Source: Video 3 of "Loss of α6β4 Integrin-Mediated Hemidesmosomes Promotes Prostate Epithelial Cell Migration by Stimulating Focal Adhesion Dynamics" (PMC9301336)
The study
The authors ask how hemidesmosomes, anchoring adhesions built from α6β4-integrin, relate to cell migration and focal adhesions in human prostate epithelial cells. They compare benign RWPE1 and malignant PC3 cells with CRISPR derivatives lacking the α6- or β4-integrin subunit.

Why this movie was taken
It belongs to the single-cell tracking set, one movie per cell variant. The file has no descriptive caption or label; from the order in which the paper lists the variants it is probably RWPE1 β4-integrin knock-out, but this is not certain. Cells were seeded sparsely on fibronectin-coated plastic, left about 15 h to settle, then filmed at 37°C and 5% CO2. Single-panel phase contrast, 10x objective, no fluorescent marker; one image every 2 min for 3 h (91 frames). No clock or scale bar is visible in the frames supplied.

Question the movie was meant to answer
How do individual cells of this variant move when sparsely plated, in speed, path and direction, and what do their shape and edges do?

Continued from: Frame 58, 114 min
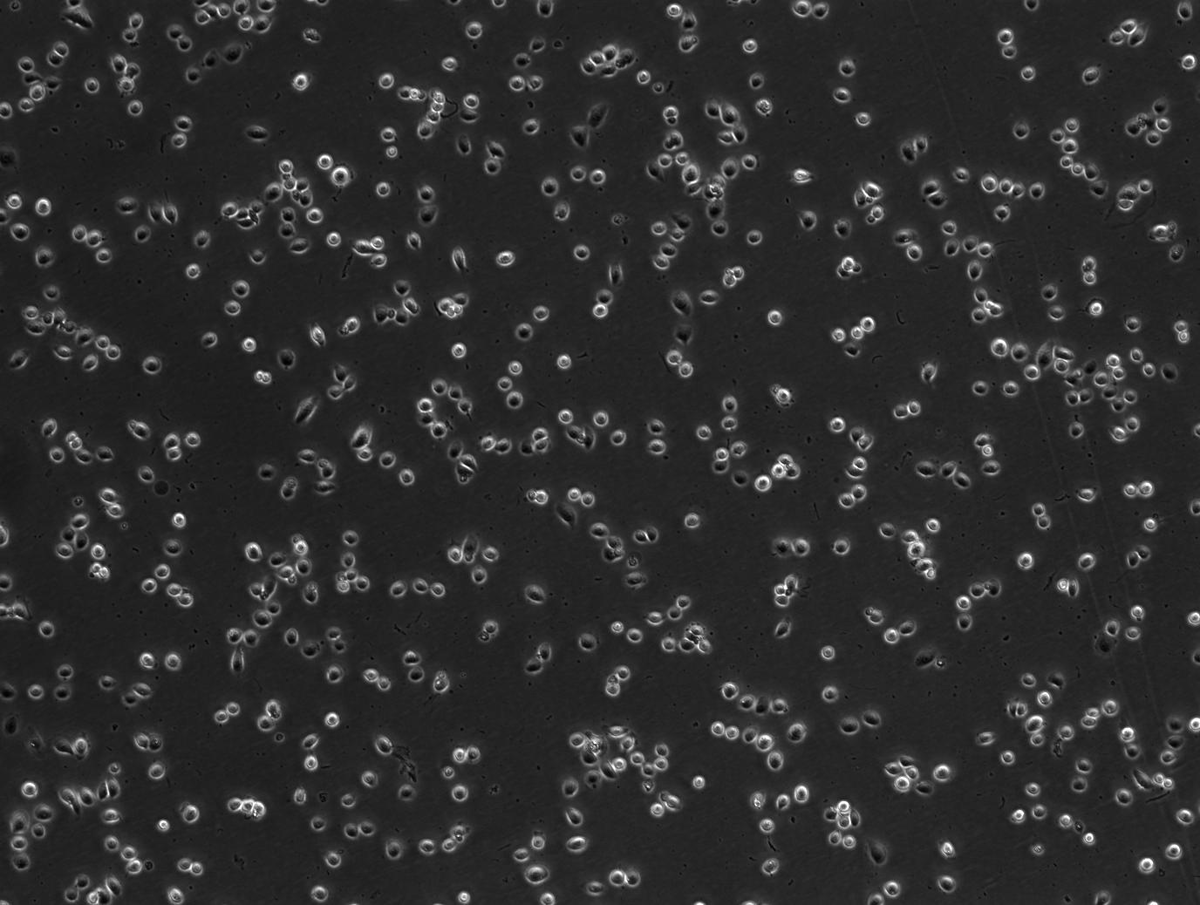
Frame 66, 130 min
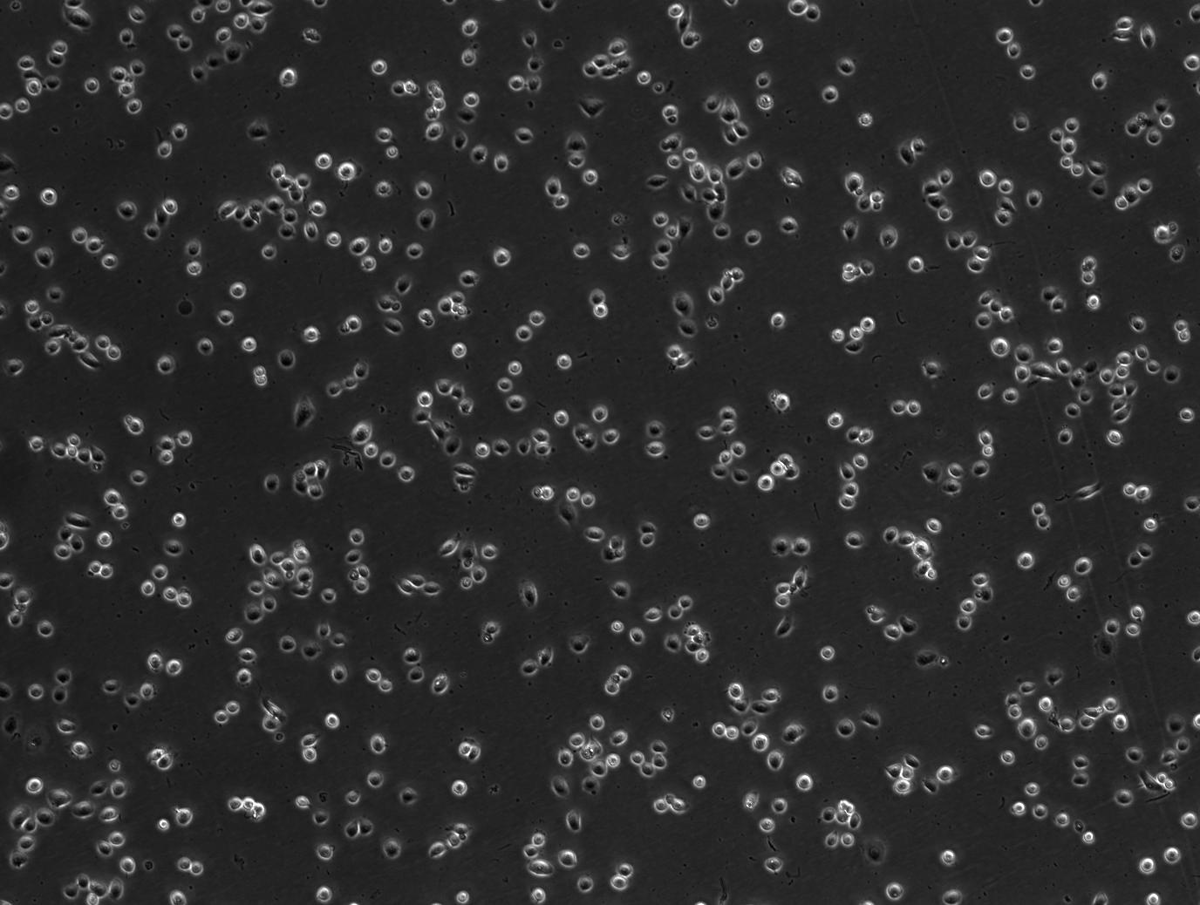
The cells keep switching shape in both directions, and some now lengthen after touching. In an evenly spaced row of three round cells, one closes on its neighbour by about 122 min, and by 128-130 min the row begins to draw out into overlapping tapered bodies along its own axis. Tension across new contacts could stretch the cells, but each could equally be spreading or crawling along its neighbour. A nearby spindle meanwhile shortens into a small oval almost in place, and four loosely spaced cells gather into a tight cluster.

Not all movement is short-range. Two compact cells that left their groups have kept going in their own directions, each now more than two diameters from its 98 min position. They advance in small even steps while their neighbours stay, so they are crawling rather than drifting, and they do so without an obvious broad lamella. The two cells born at about 66 min have flattened and elongated by 120 min, which confirms that division as a completed one.

A thread-like debris tangle and the dark disc each glide about ten diameters or more, in nearly the same direction past attached cells, strengthening the case for medium flow.

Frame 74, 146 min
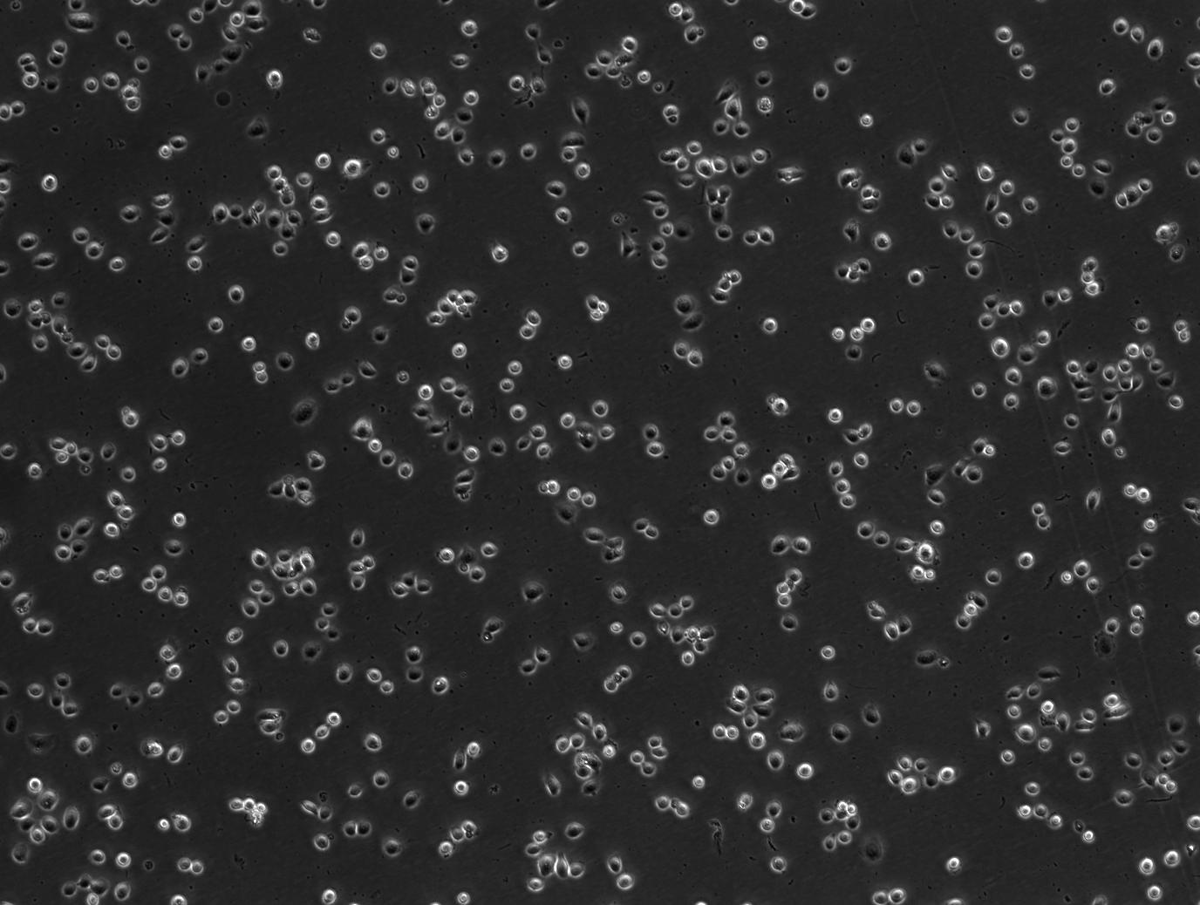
Contraction now undoes the elongation seen just before. The three overlapping, tapered cells, probably the row that had drawn out by 130 min, shorten gradually and are compact by 144-146 min, remaining beside one another. The slanted spindles in another group likewise shorten and are rounded together by the end. Stretching after contact therefore did not mature into directed crawling or lasting alignment; actomyosin probably pulled the ends in as adhesions there released, though failing protrusion would look similar.

The reverse happens in one flattened spindle, which broadens into a large dark oval by 136 min and stays in place. It probably spread its sides rather than moving off. A tangle of debris overlies it at 132 min, then passes without carrying it away, so the cell is attached.

Elsewhere, one of two stacked cells shifts gradually toward a third and bridges the gap, making a diagonal file, another short-range approach. Most compact cells remain local, with no shared heading.

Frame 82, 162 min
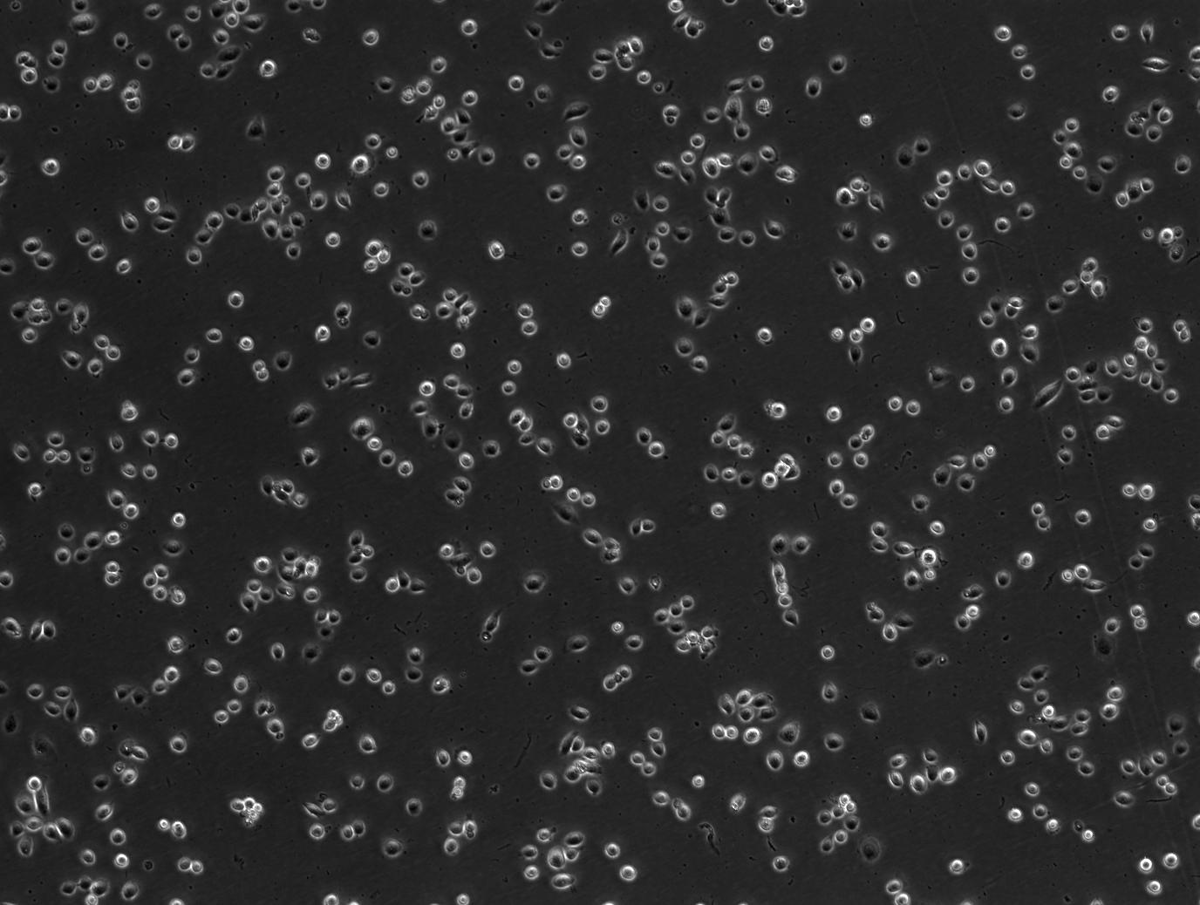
The cells are now stretching again in several places, so the contraction seen earlier was not a lasting switch in the population. In one short column, the uppermost cell swings into line and lengthens downward from about 156 min, its edges running beside a small granular body and the round cell below, so the stack looks like one long capsule by 160 min. This is probably one cell spreading along its neighbours, a guide that needs no broad lamella, while the dark cell beneath comes closer. Elsewhere a dark oval cell lengthens into a diagonal spindle from about 154 min, with little net travel. The end cell of a three-cell row thins late into a spindle along the row's axis. Opposite ends probably protrude while both stay adherent, although pulling by neighbours could contribute where cells touch.

Other cells do the reverse: a broad, dark cell gradually narrows and shortens almost in place, which would fit retracting edges. A loose pair also swivels from side by side to stacked, staying within about a diameter.

Most compact cells still hold position, yet the two that left their groups at about 98 min are now roughly four diameters on, still on their own headings. Polarity is therefore brief in many cells and lasting in a few.

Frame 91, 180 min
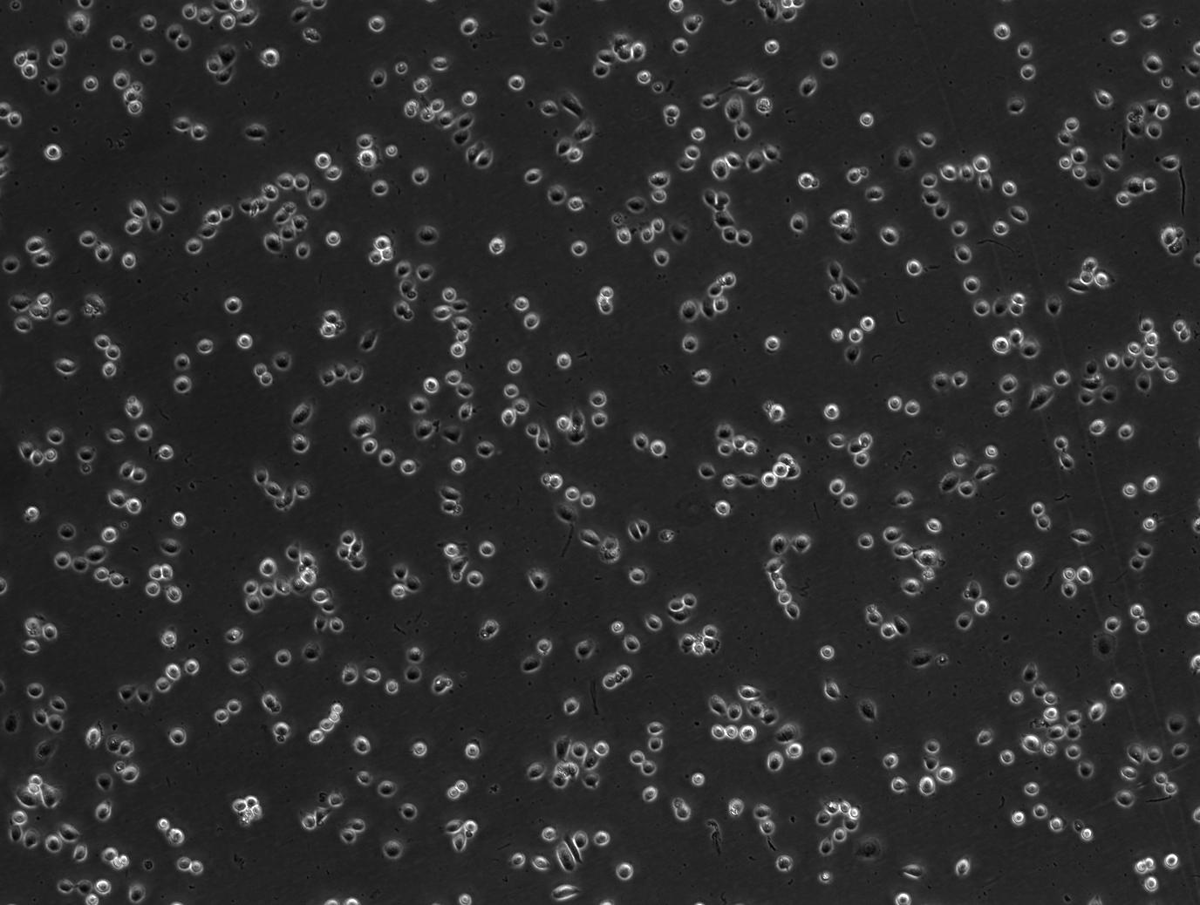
The cells end the film exchanging stretch for contraction over short distances. The upper cell of the column keeps its long outline until about 168 min, then shortens by 172 min and turns aside, so the stack resolves into separate bodies with the dark cell now joined below. In a row of three, the spindle at one end rounds up by 172-174 min, while a dark oval cell nearby draws out into a spindle from about 174 min with its centre almost fixed. A compact clump opens into a curved row, and a round cell creeps about a diameter to meet a spindle.

Motility is unequal over the whole 3 h. Among cells that could be followed throughout, about four in ten finish within half a diameter of where they began, while about a quarter finish more than two diameters away and one in ten more than three. The longest runs reach about six diameters. Of the cells that move, two-thirds keep within about 45° of their heading from one 20-min step to the next, and about one in ten turns back on itself. Headings share no common direction.

That would fit actin-linked adhesions turning over without stable anchorage, but attributing it to β4 loss needs replicate parental movies and confirmation of this variant's identity.

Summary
These prostate epithelial cells attach to fibronectin and pull on it, turning that pull into shape changes, short moves and, in a minority, sustained crawling. If β4 is absent, hemidesmosomes cannot form, leaving focal adhesions and actomyosin as the likely basis of grip and traction; neither is visible here.

At 0 min the cells were mostly compact, with some spindles. By 14 min some spindles were shortening or turning, and by 32-50 min cells had closed gaps, formed files and swivelled out of them. A long chain split after about 56 min. About ten round cells divided or began to between 0 and 98 min, for example at 26-30, 36-40, 54-58, 64-72 and 92-96 min; one that began splitting at 0 min drew back into a single large cell by 54 min. From 98 to 180 min, cells kept stretching and contracting out of step: one drew out in place by 112 min, a row lengthened by 130 min and was compact by 146 min, and a cell stretched along a column at 156-168 min, then shortened by 172 min. Clumps and threads drifted in the medium.

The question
The movie answers this partly. A typical cell moves about a fifth of its diameter in 10 min. Of cells followed for 3 h, about 40% end within half a diameter of the start, while about a quarter end more than two diameters away and the longest runs reach about six. Moving cells mostly keep their heading from one 20-min step to the next, though about one in ten reverses, and there is no shared direction. Shape switches reversibly between oval and spindle, usually without a broad lamella.

The first movie of the series, probably parental RWPE1, shows similar-looking cells taking steps of the same length but turning less: about 80% rather than two-thirds of headings persist, reversals are near 1%, and median travel in 90 min is about 1.1 rather than 0.8 diameters. The difference in turning remains among cells without close neighbours. This hints that the variant changes steering more than pace, but it is one movie each, with identities inferred from order. In another assay, β4-deficient RWPE1 cells closed wounds faster than parental cells (PMC9307480), so sparse and sheet migration may differ.

Edge dynamics are poorly resolved at 10x, there is no scale, cells in contact are hard to follow, and the behaviour cannot be credited to β4 loss from these films alone.

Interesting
Stationary cells come in several kinds. Some refractile spheres are mitotic, since they divide in place and their daughters stay rounded and paired for long periods; others may simply be weakly spread, and a few broad, dark cells may be strongly adherent. I am sure of the divisions, less so of the rest. Phospho-histone H3 and paxillin staining plus a gentle wash would separate them.

One division apparently fails: the halves re-merge (0-54 min) and the resulting cell stays larger and later spreads broadly. In lung cancer cells on fibronectin, an α5β1-integrin complex at the furrow is needed to finish cytokinesis (PMC3742740), so weak adhesion could contribute, but a single case is no rate. Confidence is moderate for re-merging, low for the cause. A nuclear label and division counts in each variant would test it.

Cells lengthen with their centres almost fixed (112, 154, 174 min), while others crawl for hours as compact ovals. Opposite ends may protrude while both hold, so elongation is not the same as front-rear polarity. Confidence is moderate for the shapes, low for the mechanism. Live paxillin and actin imaging with traction microscopy, with and without myosin inhibition, would test it.

